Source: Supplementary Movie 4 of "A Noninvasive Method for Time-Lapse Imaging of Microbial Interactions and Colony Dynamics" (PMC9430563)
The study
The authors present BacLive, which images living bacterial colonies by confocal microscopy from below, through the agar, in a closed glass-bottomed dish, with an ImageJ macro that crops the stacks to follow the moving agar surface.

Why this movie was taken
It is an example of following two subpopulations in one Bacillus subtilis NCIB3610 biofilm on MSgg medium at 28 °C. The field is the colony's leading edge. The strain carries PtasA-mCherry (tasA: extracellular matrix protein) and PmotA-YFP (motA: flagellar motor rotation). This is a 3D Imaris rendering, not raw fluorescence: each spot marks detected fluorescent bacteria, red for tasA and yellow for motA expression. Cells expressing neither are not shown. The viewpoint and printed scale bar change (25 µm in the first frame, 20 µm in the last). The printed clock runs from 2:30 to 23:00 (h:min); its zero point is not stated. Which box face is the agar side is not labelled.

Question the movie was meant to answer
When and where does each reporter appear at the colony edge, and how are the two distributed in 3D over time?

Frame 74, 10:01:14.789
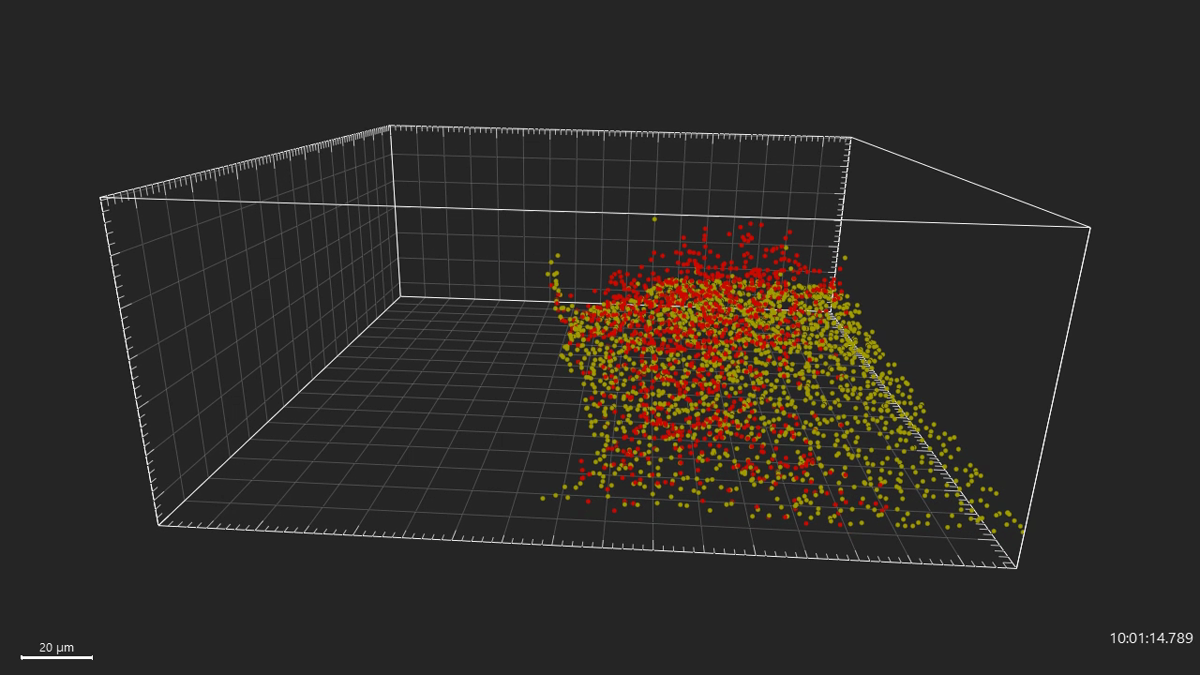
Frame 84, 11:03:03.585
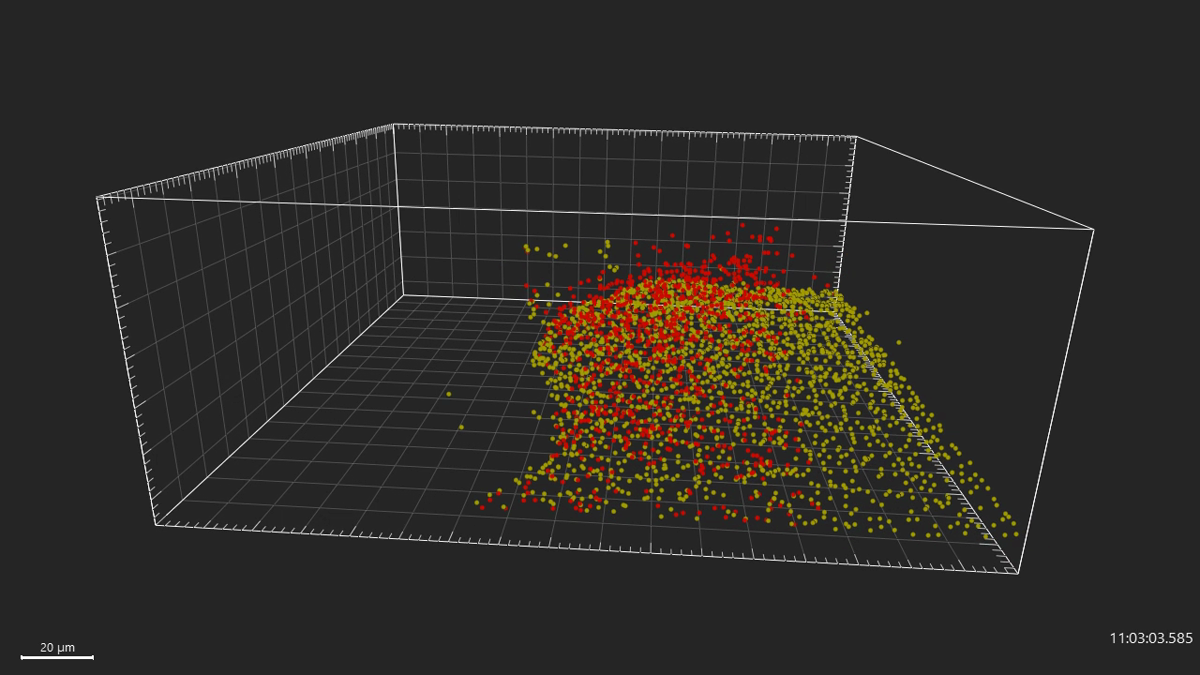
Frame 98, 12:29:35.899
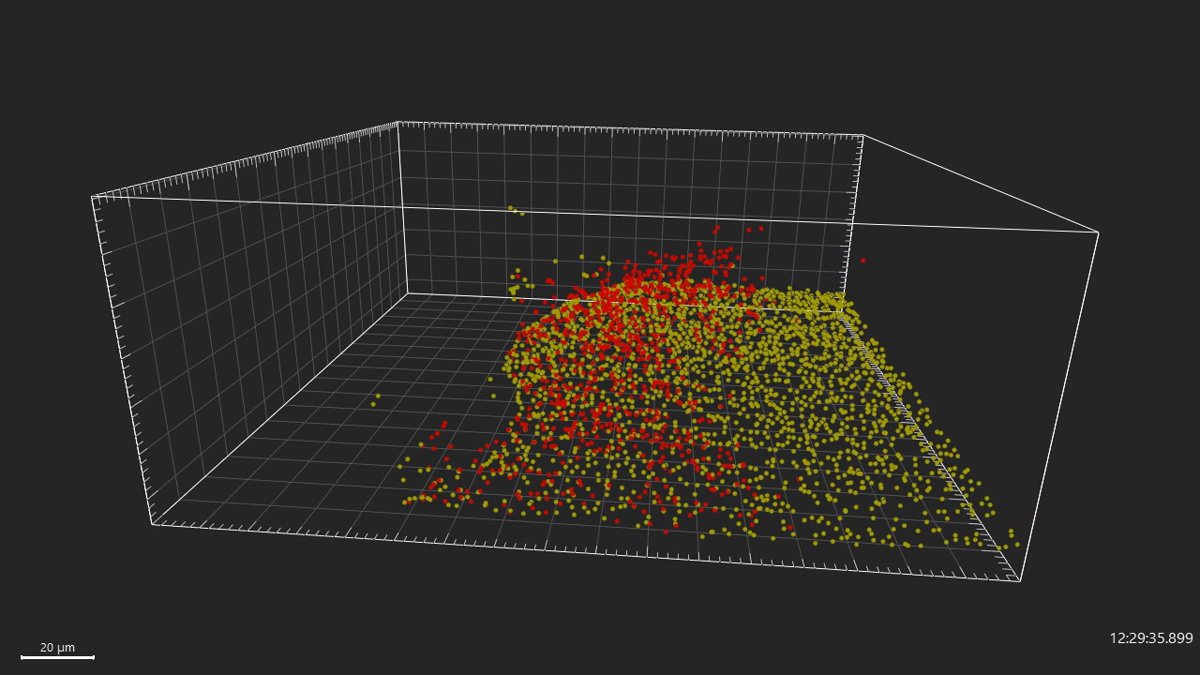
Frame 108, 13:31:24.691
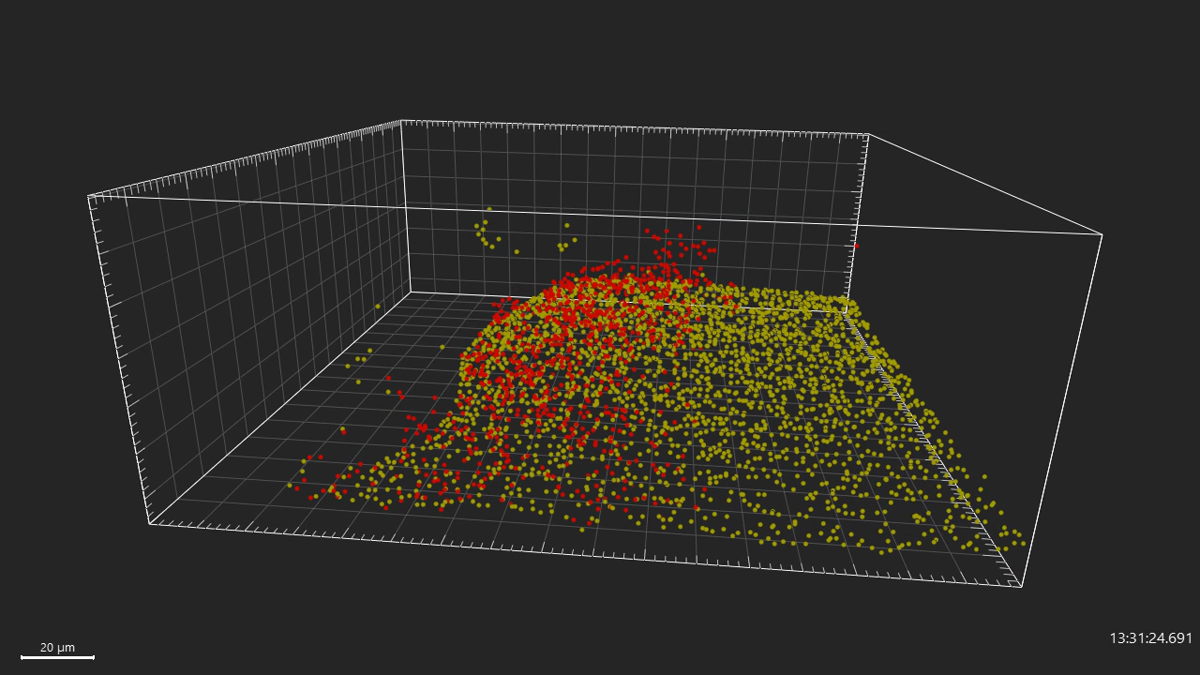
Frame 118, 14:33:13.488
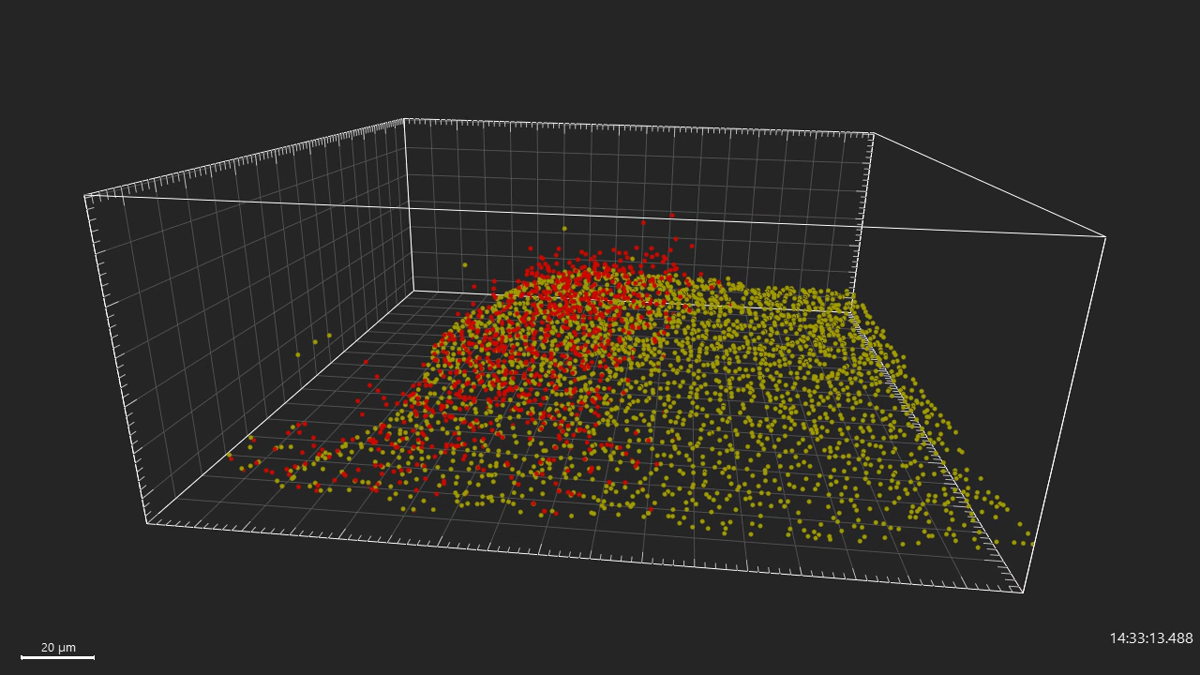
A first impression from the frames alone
TasA expression forms a travelling band of finite width whose rear limit advances faster than its cells. Seen in the frames: after an initially mixed edge, the tasA-positive belt crosses the field and leaves almost no tasA-positive stragglers behind it. Its arrangement shifts only about 3-4 µm per update, while its rear limit retreats somewhat faster, notably around 9:06-10:01 and 16:06-17:01. Transport alone does not explain this, so tasA-positive cells at the rear probably stop being detected. From other work, the B. subtilis matrix/chained state can last for a timed number of generations after which cells return to the motile state. A timed matrix state combined with growth at the front could set the belt's width. The usual account of motile cells becoming matrix producers and then spores does not predict an older region rich in motA-positive cells behind a matrix front. That the rear cells revert to motA expression is inference; motA-positive cells already lay within and under the belt.

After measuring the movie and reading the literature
Matrix-gene signal leaves biofilm cells behind it
At the growing edge of one Bacillus subtilis biofilm, the spots marking matrix-gene expression form a moving belt whose back edge outran its own trackable spots in all 20 time steps tested, so cells drop out of view of that reporter; why they do so is untested, the belt is also tilted upwards at its back so part of the loss may be optical, and a return to the motility programme is not shown.

What could not be tested comes first. The movie shows detected spots, not brightness, and has no marker for cells that express neither gene. It cannot say why matrix-gene signal is lost, nor whether the same cells regain motility expression. In the two wrinkle movies the order of loss is the opposite, so nothing below extends past this one edge field.

A biofilm edge is a conveyor: cells near the front are pushed outward almost as fast as the edge, and cells further back come to rest. Any gene that stays on only near the front should form a belt that leaves its own cells behind. That is seen here. In a frame fitted to the drawn box, the rear of the tasA belt advances 5.2 µm per 31-min update, whichever percentile defines it. The trackable red spots at the rear move more slowly in 20 of 20 updates, 3.8 µm pooled, and in 4 of 4 blocks; wrong-time pairings never gave so strong a match and an injected 5.2 µm shift was always recovered. Neighbouring motA spots agree when pooled (2.8 µm; 4 of 4 blocks), though single updates are noise (11 of 20). Only a minority of spots can be matched, so faster cells may be missed. Red density falls to nearly nothing within 20 µm behind. There are no special bursts, and the belt widens from 46 to about 70 µm.

The belt is also tilted: in most sampled times its top climbs to about 20-26 µm towards the rear, while motA cells stay low. A supplementary side view shows a lifting, dimming red layer. Loss of faint, high cells may thus set part of the rear limit. Against this as the whole story, the low motA sheet develops its own rear limit about 9-10 h later, and one raw panel, 12 h, shows band, yellow fringe, darkness. Fading in ageing biomass is the simplest account, at about 55%.

Reversion to motility has no support. motA cells already fill the belt; their modest rise as red leaves is partly reproduced by pasting red spots over settled yellow (12-22% in 5 of 5 frames), though a residual difference remains.

The source paper states that inner-colony expression fades and shows the band. The nearest paper I opened describes a sporulation wave trailing the edge by about 12 h; a 2018 paper on matrix wave fronts could not be opened and may hold the same result. What is left is the comparison of belt and cell speed in one rendered movie.

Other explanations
(a) Height or depth loss (~35%, can coexist): red rises towards the rear, and Supp Fig 1A YZ shows a red layer lifting and dimming. Against: visibility is claimed to about 75 µm and Movie 5's high red layer persists. Not separable without intensities.
(b) Timed matrix state with reversion to motA (~5%): yellow density rises only from about 7 to 9 per 100 µm2 as red leaves. Pasting real belt reds over settled yellow removed 12-22% of yellow in 5 of 5 frames, but the belt still holds 6-30% less yellow than the pasted control, so a residual difference remains (lower original density, height or real gain). Red-to-yellow matching gave z 2.1-2.4 against null 1.9-2.5 in the two rear bins and belt: weak test, no support. In 2 of 2 wrinkle movies red outlasts yellow.
(c) Forward transport only (<5%): contradicted by 20 of 20 updates and by settled, non-moving yellow behind; a fast unmatched minority is not excluded.
(d) Bleaching or dose (~5%): could fade oldest cells of both colours; not excluded.
(e) Rendering or camera drift (<3%): settled yellow stays still (-0.2 µm per update) in the fitted frame.
(f) Sporulation or death of matrix cells: possible cause of fading; untested.

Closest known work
Nearest opened: PMC12919038, edge of a B. subtilis biofilm as a propagating wave of proliferating cells that convert to spores at its trailing edge, with sporulation following the edge's past path about 12 h later. Same geometry and timescale; differs in reporter (sporulation, not tasA/motA) and scale. PMC9430563 (source, opened in passages): same band in raw images and inner fading stated; no speeds. PMC9486643 (opened): NCIB 3610 features mostly fall behind the leading edge, so cells slower than the front are expected; no reporter belt. PMC10661151 (opened): in submerged biofilm tapA peaks early and hag rises as tapA falls, motile cells beneath matrix cells; no travelling belt; it leans towards reading (b). PMC5883974, Srinivasan 2018, "Matrix Production and Sporulation in Bacillus subtilis Biofilms Localize to Propagating Wave Fronts" (not openable; title only): by title the closest of all and may already contain this. Left as new: the belt-rear versus cell-speed comparison and the tasA-then-motA order, in one field.

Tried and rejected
Pattern matching in the belt interior: barely above null. Single-update yellow matching: at noise, 9 of 20 outside the slower range. Same-time red/yellow anticorrelation: uninterpretable because opaque spots hide each other. Yellow rise as evidence of reversion: partly reproduced by pasting reds over settled yellow. Front-wall heights at low red density: biased, not used. Bursts of rear speed at the two named times: not found. Srinivasan 2018 full text: unavailable. Not testable here: mCherry intensity per cell, YFP gain in the same cell, mutants, growth-rate scaling.

